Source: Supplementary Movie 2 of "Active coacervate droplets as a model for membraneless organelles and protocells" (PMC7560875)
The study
The authors build cell-free droplets from RNA (poly-U) and a short peptide, Ac-FRGRGRGD-OH. A chemical fuel, EDC, turns the peptide's negatively charged aspartate into an anhydride, raising its overall charge from +1 to +3 so that it can bind RNA; the anhydride spontaneously hydrolyses back to the precursor. They ask how this reaction cycle controls droplet behaviour.

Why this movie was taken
It is a confocal time-lapse following individual droplets during part of the fuel cycle. The sample holds 23 mM peptide precursor and 4.1 mM poly-U, with 25 mM EDC added (supplement; the related figure legend says 20 mM). There are no cells. Cy3-A15, a fluorescent strand hybridized to the poly-U, reports RNA. Single panel; the false colours appear to run from dark blue (low signal) to yellow-white (high). The printed clock runs from 00:00 to 04:26, apparently min:s; its zero is not stated to be the moment of fuel addition. Scale bar 5 µm.

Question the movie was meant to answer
How do the size, shape and internal RNA distribution of individual droplets change, if at all, over this period?

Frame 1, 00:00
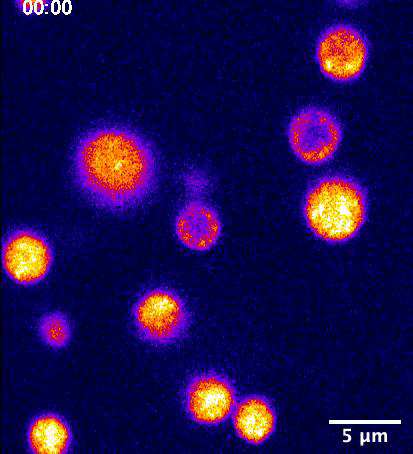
This is a droplet system driven by a fuel. Poly-U is a long polyanion, and the precursor peptide, at net +1, binds it too weakly to condense it. EDC converts the peptide's aspartate into an anhydride, leaving the arginines to dominate at +3. Many such peptides can then bridge RNA chains, and the mixture separates into an RNA-rich liquid (a complex coacervate) and a dilute solution. Hydrolysis continually removes the anhydride, so the droplets should last only while fuel makes up the loss. The movie tests how individual droplets behave as that balance shifts.

Condensation has already happened: Cy3-A15, reporting poly-U, is concentrated in droplets mostly 3–4 µm across, with little signal in the surrounding solution. Their round outlines fit liquids shaped by surface tension, and two neighbours touch, or nearly so, without having merged. RNA is not distributed alike in all of them. Most are filled throughout, but two have a dimmer centre within an RNA-richer rim, perhaps an early RNA-poor interior or vacuole, though a single optical section cannot settle this. The hazier droplets probably lie partly out of focus, so their brightness is a poor guide to RNA content. One frame cannot show whether anhydride is rising or falling, but the study's full-cycle movie shows this same field at about 12.6 min on its clock, long after early droplet fusion. With the same peptide and RNA, vacuoles appear about 10 min after fuel and decay follows (PMC9400878), so anhydride is probably already declining.

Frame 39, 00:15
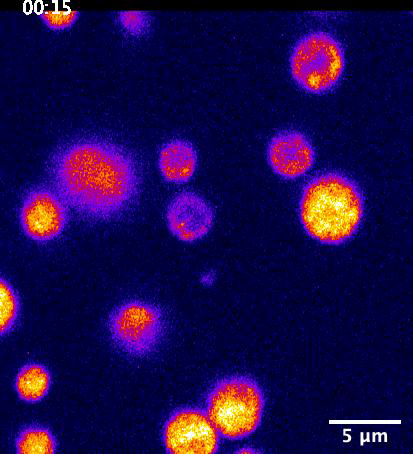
Over these 15 seconds the droplets mostly drift, with no detectable growth, shrinkage or fusion, while RNA distribution changes inside at least one of them. The upper right droplet, only unevenly dim at first, now has an RNA-poor interior, with poly-U concentrated along its rim, brightest at the side and bottom. The dim interior becomes clearer over several seconds, so flicker is unlikely, but a change in optical section could contribute. One guess is that anhydride loss is weakening peptide-RNA bridging, so dilute solution collects inside faster than it escapes; the movie cannot measure that chemistry.

The two original hollow-looking droplets look more filled when sectioned off-centre, which fits an RNA-poor core enclosed by a shell.

Droplets that seem new, such as the one beside the large hazy droplet, are drifting into focus, not nucleating. A small droplet appeared to touch the central hollow one, then separated without merging. Likewise, the lower pair now includes a newcomer; the original right-hand partner has moved almost out of view.

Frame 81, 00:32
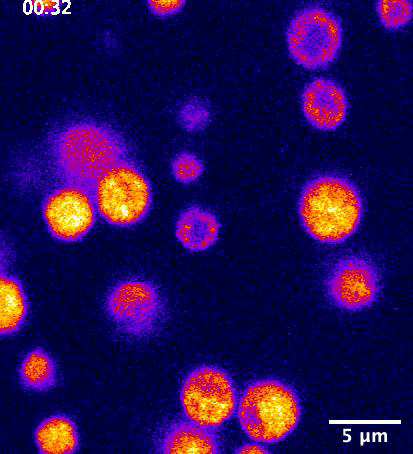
The droplets are reorganising their RNA internally, at different rates, rather than dissolving outright. In the upper right droplet, the uneven poly-U patches have given way to a more continuous rim around a broad RNA-poor interior, while its outer diameter has barely changed. That fits RNA redistributing within the droplet, possibly with some loss, though focus affects brightness. The right-hand droplet of the lower pair, nearly filled at 00:15, has gained an off-centre RNA-poor pocket that persists from about 00:20, as expected if dilute solution collects locally before a large cavity forms. Falling anhydride remains the probable but unmeasured cause.

The two original hollow droplets show RNA-rich rings again, supporting a shell around a core. The large right-hand droplet stays filled, so the droplets are not changing in step.

Droplets also meet without fusing: a small newcomer drifted into focus against a neighbour beside the central hollow droplet, then separated. Brief contact, or depth overlap, may explain this.

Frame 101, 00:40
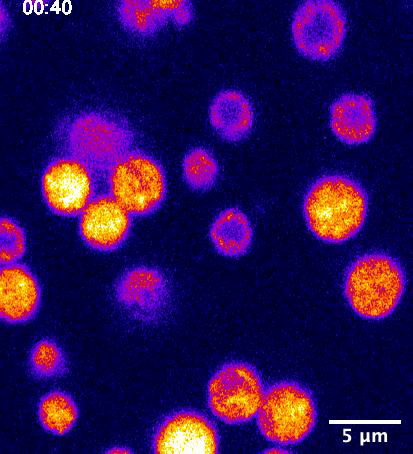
The droplets remain at different stages of internal reorganisation, and close contact still does not make them fuse. Three RNA-filled droplets now sit against one another, all fairly sharply focused, so depth overlap is a weaker explanation; yet no neck forms and each stays round. Surface charge or a stiff, slowly relaxing RNA network could resist merging, but the contacts last only seconds, too briefly to tell.

Within the cluster, the right-hand droplet has uneven poly-U, with dim streaks between richer patches, possibly a partly demixed interior. The hollow droplets keep their RNA-poor cores, and a fifth or so appears as droplets drift into focus, already hollow. Their rims are dimmer than the filled droplets, as expected if hollowing accompanies RNA loss, though a thin shell would also look dimmer.

The RNA-poor pocket in the lower pair's right-hand droplet narrows to a crescent along one side but does not close. A lasting compartment turning partly out of the section explains that better than a pocket that empties and refills within seconds.

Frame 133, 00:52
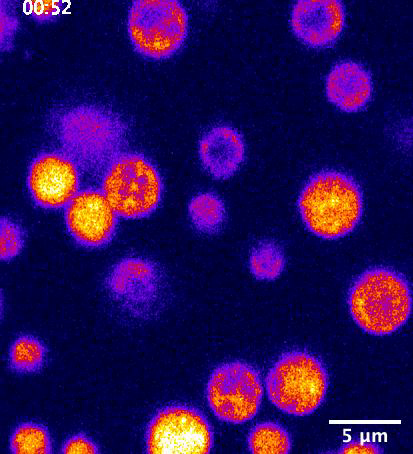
RNA-poor regions are opening inside more droplets, and two hollow in ways that suggest the early steps. In the cluster's right-hand droplet, the faint streaks sharpen into several separate RNA-poor spots that persist over the last few seconds, as expected if dilute solution collects at many internal sites. The droplet at the lower right goes further: its nearly even poly-U turns mottled, then leaves one broad dim centre inside a richer rim. Small vacuoles may be merging or growing into a single core, though rotation or a shift in optical section could mimic part of this. Neither droplet shrinks; each is slightly wider, by about 0.1 µm, so this is internal demixing with, if anything, a little swelling.

Size alone does not set the timing: the large right-hand droplet and the cluster's two smaller, RNA-rich members stay filled.

Cluster contacts have now lasted about 12 seconds without fusion, and the lower pair separates after similar contact, strengthening the case for resistance to merging, by charge or slow relaxation.

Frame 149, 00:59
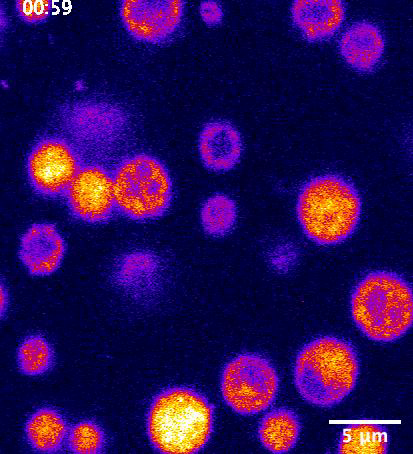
Poly-U is separated within single droplets into RNA-rich and RNA-poor regions. In the lower pair, the right-hand droplet's narrow RNA-poor crescent broadens over about four seconds into a large region beside a dense RNA mass. By 00:59 it is a rounded pocket bounded by a thin rim, as expected for an off-centre vacuole. Its position shifts around the droplet, so rotation or a changing section probably exaggerates the apparent growth. A dim side has been visible in this droplet since about 00:20–00:30, so the compartment is lasting rather than newly formed. Its partner also stays uneven, with RNA gathered on one side.

The lower-right droplet keeps its dim core, now broader and irregular, and the cluster's spotted droplet shows fewer, larger patches, hinting that vacuoles coalesce. The large right-hand droplet stays filled.

The spotted droplet briefly parts from the cluster and touches again without merging, so those contacts are reversible and fusion remains resisted.

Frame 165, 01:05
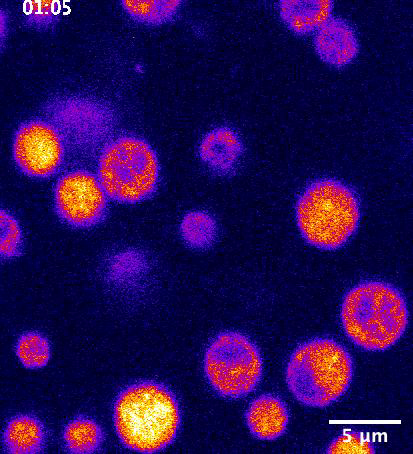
Poly-U is segregating into sharply unequal regions within more droplets, and the droplets that are hollowing are also widening. In the lower pair, the left-hand partner goes from uneven to clearly two-sided within about two seconds: an RNA-poor cap sits against an RNA-rich mass, and the split persists to 01:05. Its neighbour keeps a pocket of similar size, so that is a lasting compartment, not a passing fluctuation. Both RNA-poor regions stay brighter than the outside solution; they may retain some poly-U, or the section may collect light from RNA above and below.

The lower-right droplet now shows two dim regions divided by an RNA-rich strip, so the single core described earlier was probably several vacuoles, not yet fully merged. It has grown from about 4.1 µm at 00:52 to 4.4 µm, as expected if dilute solution is inflating the vacuoles. The cluster's spotted droplet gathers its patches into a broader dim interior, consistent with coalescence, and is also slightly wider. The large right-hand droplet dims centrally only briefly and holds its 4.1 µm, so it still counts as filled.

The cluster's left-hand droplet detaches cleanly, and the upper right pair touches, parts and touches again: contact still does not lead to fusion.

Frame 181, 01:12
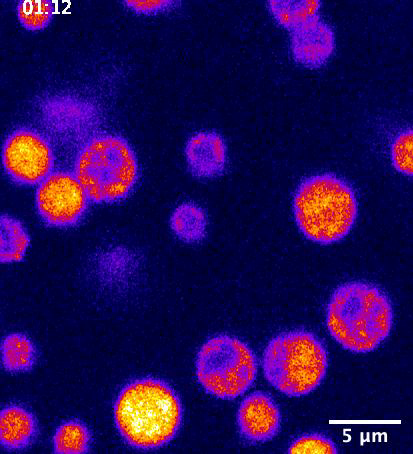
The RNA-poor compartments persist and change shape inside droplets that do not shrink. In the lower pair's left-hand droplet, the dim cap becomes a rounder, off-centre pocket with a thin poly-U rim, as interfacial tension would favour for a vacuole. Its partner keeps a dense RNA mass, but the RNA-poor side becomes narrower and less dark; rotation or a changing section is likelier than refilling.

The lower-right droplet keeps a distinct round pocket and a weaker second dim region, with RNA-rich material between them. If these are separate vacuoles, they merge slowly, perhaps because the RNA-rich material between them is viscous. The cluster's spotted droplet again shows more than one dim patch, so its vacuoles have not finished coalescing, but its middle keeps losing RNA relative to its rim, from about 0.8 of the rim signal at 00:59 to 0.6 now. It has also widened to about 4.2 µm, which fits vacuoles taking in dilute solution.

The large right-hand droplet stays filled. A small filled droplet touches the lower pair's right-hand member near 01:08, then separates, again without fusing.

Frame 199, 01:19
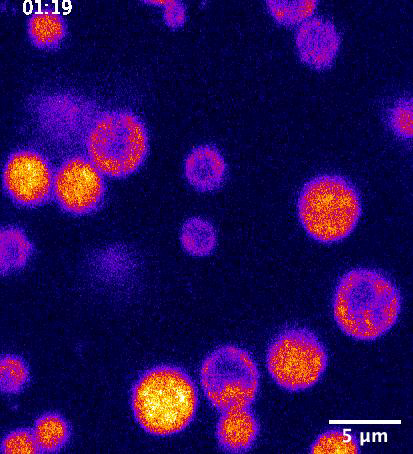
The RNA-poor compartments are enlarging or merging in some droplets, and none of these droplets shrinks. In the lower pair's left-hand droplet, the off-centre pocket spreads within about four seconds until a thin poly-U rim encloses most of the section, with the remaining RNA-rich material gathered on one side. A vacuole growing by taking in dilute solution would look like this, though rotation may add to the apparent growth. Its partner now looks almost filled; so fast a change suggests its pocket turned out of plane rather than refilled. The lower-right droplet is now about 4.6 µm wide, up from 4.0 µm at 00:40, and its core has cleared further, so swelling and hollowing go together there.

The cluster's spotted droplet briefly shows two rounded RNA-poor pockets divided by an RNA-richer strip, then one broad, less sharply bounded dim interior. The pockets may have coalesced, but similar appearances have reversed before. The large right-hand droplet and the cluster's two smaller members stay filled.

A small filled droplet settles against the lower pair's hollow member for about three seconds, and the cluster shifts from a triangle toward a chain. No droplets visibly fuse, so their contacts remain mobile.

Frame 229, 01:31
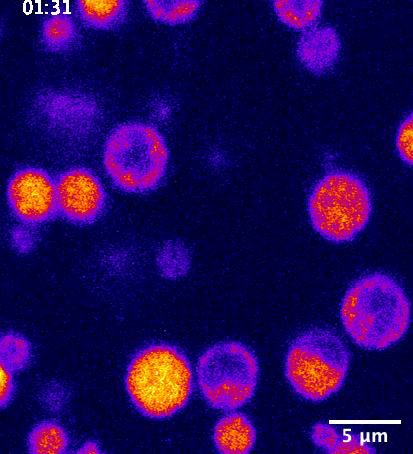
The cluster's spotted droplet has now settled into a hollow state. By about 01:24 its scattered dim patches have become one RNA-poor core inside a poly-U rim, still uneven, and this holds to 01:31. That lasts longer than the earlier reversals and revives the idea that many small vacuoles coalesce, although coalescence itself was not resolved. Its outer diameter does not shrink, so RNA is probably being displaced by dilute solution rather than the whole droplet dissolving.

In the lower pair, the right-hand droplet's RNA-poor cap returns within seconds and is sharp from 01:24, too fast for repeated refilling, so rotation of a lasting two-sided droplet fits best. Its partner keeps a large pocket. The lower-right droplet's RNA-poor interior broadens, leaving RNA-rich patches along one side.

Filled droplets stay filled. The brightest touches the hollow partner near 01:23 and separates. A small droplet meets the large right-hand one near 01:27, then fades to a haze beside it, suggesting it left focus rather than fused.

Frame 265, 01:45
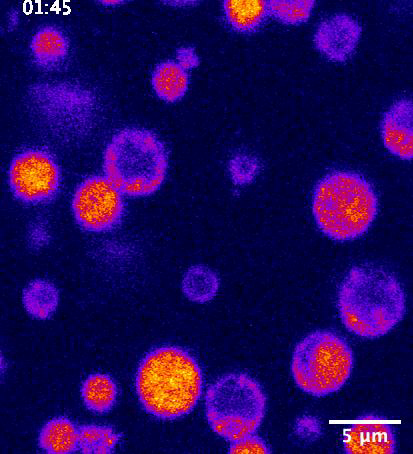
Droplets that have already demixed keep their RNA-poor compartments, and the two-sided droplet gives the clearest case yet for rotation. Its poly-U mass lies opposite a dim cap until about 01:38, then the boundary tilts, and by 01:45 the mass sits to one side, still within a thin rim. The lasting compartment appears to have turned rather than emptied and refilled.

Its hollow partner now holds only a small RNA-rich remnant at the bottom. The lower-right droplet loses most of its rich patches without shrinking, so its RNA may be dispersing or leaving, though its blurred top edge suggests a focus shift. A droplet only about 2.5 µm wide also resolves into a faint ring, so small size does not prevent hollowing.

The large right-hand droplet dims unevenly near 01:45, possibly the onset of demixing, but earlier dimming there reversed. One filled cluster member touches the hollow droplet, leaves, then touches it again as it parts from its filled neighbour; none fuse.

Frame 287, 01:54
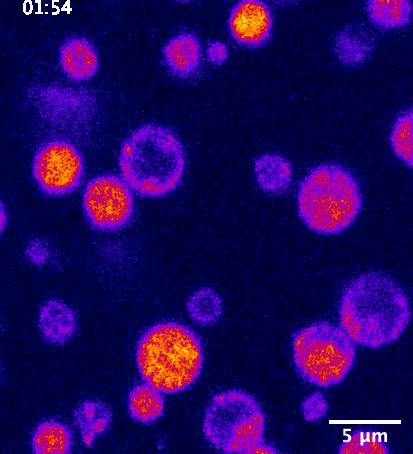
RNA is now demixing in the smaller droplets too. The small droplet at the left, only unevenly filled before, shows a poly-U ring around an RNA-poor core from about 01:47. By 01:54 that single core gives way to several dim spots, so it may hold multiple vacuoles that come in and out of the section rather than progressing steadily to one cavity. The irregular droplet near the lower left is more striking, and is probably breaking up: one faint body 2–3 µm wide holds separate RNA-rich clumps, some projecting beyond its outline, and they rearrange every second or two. Several overlapping droplets would be less likely to move together like this.

The two-sided droplet's RNA-rich mass swings from one side to the bottom by 01:48 and stays there, which again fits rotation. The remnant in its hollow partner also shifts sideways and looks larger, so the earlier section probably understated it.

The large right-hand droplet is still mostly filled, but the unevenness seen at 01:45 persists, with one side poorer in RNA, so slow demixing may have begun. The two-sided and lower-right droplets touch from about 01:50 without fusing, and neither visibly shrinks.

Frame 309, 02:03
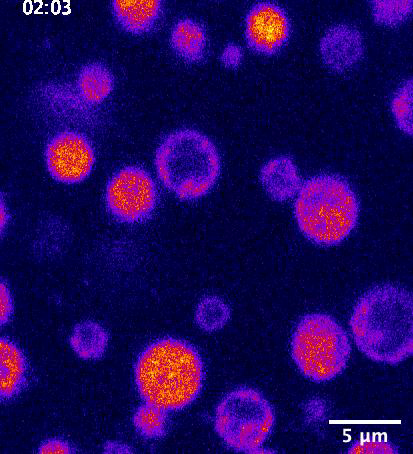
Most droplets that have demixed keep their RNA-poor compartments, but one small droplet appears to be falling apart. The irregular droplet near the lower left separates into two or three faint pieces by about 02:00 as it fades and drifts out of the field, so fragmentation is likelier than overlap, though focus also changes. Weakening peptide-RNA bridges would have this effect, the last RNA-rich clumps coming loose once little holds them together.

The two-sided droplet's poly-U mass moves from the bottom to the side by about 02:00, leaving a dim crescent opposite; by 02:03 it looks almost filled, as expected if the compartment is rotating out of the section. The cluster's formerly spotted droplet, now the central hollow one at about 4.5 µm, retains its RNA-rich patch on the lower rim, while the hollow droplet near the bottom edge replaces one RNA-rich mass with several patches, through redistribution or a changed section. One small droplet remains a faint ring.

The large right-hand droplet stays poorer in RNA along its top, a weak difference but one that has lasted since about 01:45.

The central hollow droplet separates from its filled neighbour after several seconds of contact, and a small droplet meets the large right-hand one from about 02:01. Neither contact leads to fusion.

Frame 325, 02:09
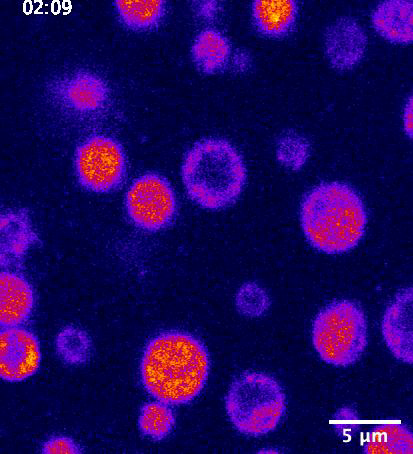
At the left edge, a droplet is breaking up. It enters with a lobed, irregular outline, its RNA-rich strands enclose dim spots, and by 02:06–02:09 small pieces project from its rim and the shape changes from frame to frame. The study's full-cycle movie labels this droplet as dissolving. Loss of anhydride would weaken the walls between vacuoles until the droplet tears, with pieces coming off rather than the whole sphere shrinking evenly.

The other RNA-poor compartments persist while their orientation changes. The two-sided droplet, nearly filled at 02:03, shows its dim side again about a second later and keeps it beside the poly-U mass through 02:09, supporting rotation over refilling. In the hollow droplet near the bottom edge, scattered RNA-rich patches give way to one mass opposite a dim pocket, by coalescence or a turned section. The central hollow droplet's rim patch fades unevenly, so spreading and rotation both remain possible.

A droplet entering below the fragmenting one has an RNA-poor core inside a bright, lopsided rim. A core can therefore open while much poly-U remains concentrated; this may be an earlier stage, or a droplet bleached less because it was outside the scanned field.

The large right-hand droplet's poorer top persists, so weak demixing is likely. The small droplet touching it separates, again without fusing.

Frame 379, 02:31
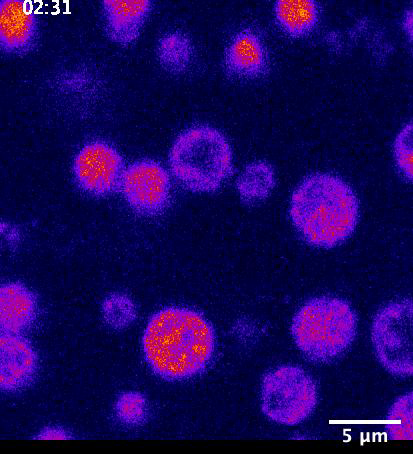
One droplet now breaks into pieces while larger ones are still demixing. The faint droplet at the upper right, one of the two already hollow at 00:00, keeps a round outline of about 3 µm until about 02:24, then becomes ragged and by 02:29–02:31 is several separate faint patches. Neighbours come back into focus in between, so drift alone does not explain it; a thin RNA shell losing its peptide bridges and tearing does. At the left edge, the irregular droplet also shrinks to small remnants from about 02:13, partly by leaving the field.

In the large right-hand droplet, the poorer top spreads until poly-U is richest in one patch, so demixing is likely there, and the droplet widens from about 4.4 to 4.6 µm. The RNA-rich droplet at lower centre, nearly even at first, shows distinct RNA-poor spots by 02:27–02:31 and also widens to 4.6 µm. Both fit small vacuoles opening and taking in dilute solution, though the spots need to persist. Several droplets dim and blur together by 02:31, so focus drift probably explains much of that dimming.

The two-sided droplet looks almost even from about 02:16; its RNA-rich mass may now face the section, but remixing is harder to exclude than before. The bottom hollow droplet softens into mottling, while the central one keeps its core.

The filled pair touches, parts slightly, then touches again without fusing.

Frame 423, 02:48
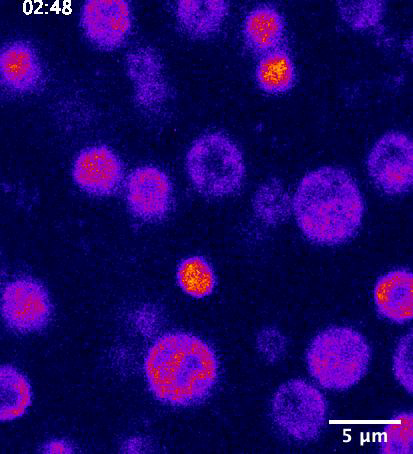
The upper-right droplet's breakup finishes: its faint pieces drift apart until about 02:40 and then fade into the background, so this droplet ends by fragmenting rather than by shrinking as a sphere. In related fuelled droplets, hydrolysis makes a poly-U shell swell and split into pieces that last only seconds (PMC9828839).

Demixing is now established in the lower-centre RNA-rich droplet: the spots seen at 02:31 persist, and from about 02:33 an off-centre RNA-poor pocket stays open, irregular and bordered by poly-U-rich material. By 02:48 the rest of the droplet is also dimmer, yet its diameter has risen from about 4.6 to 4.8 µm. RNA may be leaving while dilute solution fills the space, though focus and bleaching could add to the dimming.

The large right-hand droplet has a poorer upper region until about 02:46, then looks more even, with faint dim specks, and it too is near 4.8 µm. The formerly two-sided droplet stays nearly even throughout, so rotation alone is becoming a less convincing explanation and remixing more plausible.

A bright, compact droplet drifts into focus at mid-field, still RNA-filled, while another at the right edge has a core within an RNA-rich shell, so stages still coexist. Two filled droplets near the top overlap in a peanut shape around 02:43, then separate: even this close contact does not end in fusion.

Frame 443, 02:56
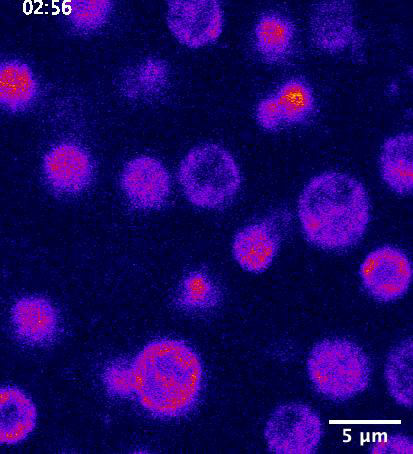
RNA-poor space is now opening more clearly inside the two largest droplets, neither of which shrinks. The lower-centre droplet's single pocket gives way to two dim regions within a poly-U-rich rim, divided by an RNA-rich strip that is distinct from about 02:52. If these are two vacuoles, the strip may be viscous material that has yet to drain from between them, though a turned section could look similar. The large right-hand droplet, nearly even at 02:48, regains its poorer upper region, and by 02:56 this is broad, bounded by a rim and set against a richer patch below. That strengthens the case for demixing there, but it needs to persist.

The compact mid-field droplet fades, brightens and fades again within eight seconds; focus drift, not RNA loss, explains that.

The central hollow droplet touches its filled neighbour around 02:54–02:56, then parts. Small droplets press against the bright upper droplet and the lower-centre one for several seconds, still without visible fusion.

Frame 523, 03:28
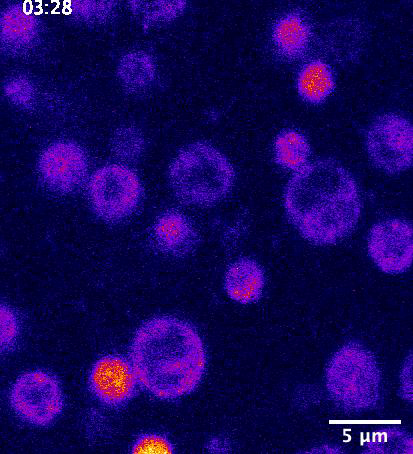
The large right-hand droplet has now clearly demixed: its RNA-poor upper region persists from 02:56 to 03:28, sharpening by 03:12–03:18 into a broad compartment beneath a thin poly-U rim, with the RNA-richer phase below. The lower-centre droplet's rim also dims and its interior clears, leaving an RNA-rich strip across its lower part. Both are now about 5 µm wide, as expected if dilute solution is swelling vacuoles while peptide-RNA bridges weaken.

The droplet beside the central hollow one follows. It held 3.1–3.3 µm while filled; now an RNA-poor core, clear from about 03:17, opens as it widens to 3.7 µm, so swelling again accompanies hollowing. At the top edge, a large dim droplet sheds lumps from its lower rim at about 03:20–03:24 and then fades; the study's full-cycle movie labels it as dissolving. The formerly two-sided droplet, in contrast, stays near 4 µm and becomes oval, and the oval turns with it, so part of it may no longer relax like a simple liquid.

The right-hand ringed droplet loses its bright shell, through redistribution, RNA loss or a changed section. Bright droplets entering below come from outside the scanned field, so bleaching probably explains part of the residents' dimming.

The small upper pair shares one elongated outline at 03:07, then separates, and a bright droplet rests against the lower-centre one; neither contact ends in fusion.

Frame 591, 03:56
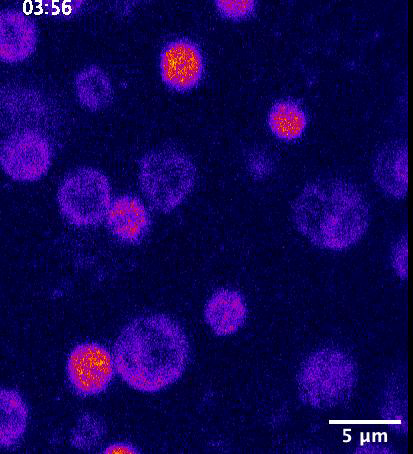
The largest droplets stay demixed, and their RNA-poor space is organised differently in each. In the large right-hand droplet, an RNA-rich strip divides two dim compartments by 03:32. A strip is still present at 03:52 but tilted differently, which fits a slowly draining wall between vacuoles turning with the droplet. The lower-centre droplet's strip fades instead, leaving one broad core inside a poly-U rim from about 03:42 to 03:52. Its vacuoles may have merged, though by 03:56 more of the section is filled, probably because focus or orientation shifted. Both droplets keep their diameter of about 5 µm.

The droplet beside the central hollow one keeps the core seen at 03:28. It blurs around 03:40–03:48 as focus drifts and is a clear ring again by 03:55, so that droplet has hollowed, and at about 3.8 µm it is wider than when filled. The central one becomes fainter and looks slightly narrower, about 4.1 instead of 4.4 µm; early RNA loss is possible, but so is an off-centre section. The formerly two-sided droplet stays even and oval, and turns without rounding up.

Compact, RNA-rich droplets remain filled. One parts from the lower-centre droplet by 03:47 and touches it again by 03:56, without fusing.

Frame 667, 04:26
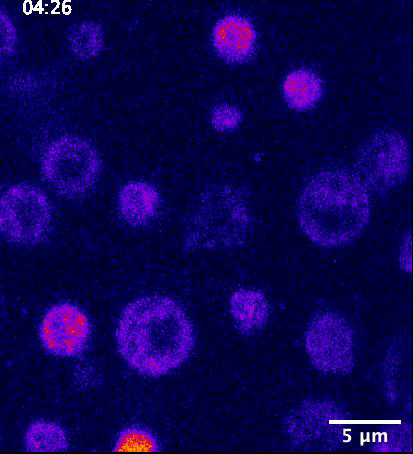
The central hollow droplet now breaks down. Its poly-U ring is still recognisable at 04:01, then fades while narrowing to about 4.0 µm by 04:11. By 04:21–04:26 only faint, scattered patches remain, spread over a slightly wider, irregular area. This is the cluster's former spotted droplet, so a single droplet has gone from nearly filled through separate vacuoles to one core and then fragments, in about four minutes. Such an end fits bridging too weak to hold the thin shell together, and resembles the earlier breakup at the upper right. Drift out of focus could explain fading, but less easily the lost round outline beside neighbours that stay sharp.

The other droplets are at earlier stages. The droplet that sat beside the central one keeps its core and ring, and its left-hand partner, filled until now, opens an RNA-poor core by 04:18–04:26. The large right-hand droplet's dividing strip gives way to an RNA-rich cap over one broad compartment, through vacuole merging or rotation. Both large droplets stay near 5 µm. The formerly two-sided droplet is now clearly oval, about 1.3 times longer than wide. The bright droplet parts from the lower-centre one by 04:11 without fusing and looks mottled by 04:26, perhaps beginning to demix. Over the movie, hollowing with slight swelling, followed in a few droplets by fragmentation, replaces any steady shrinkage.

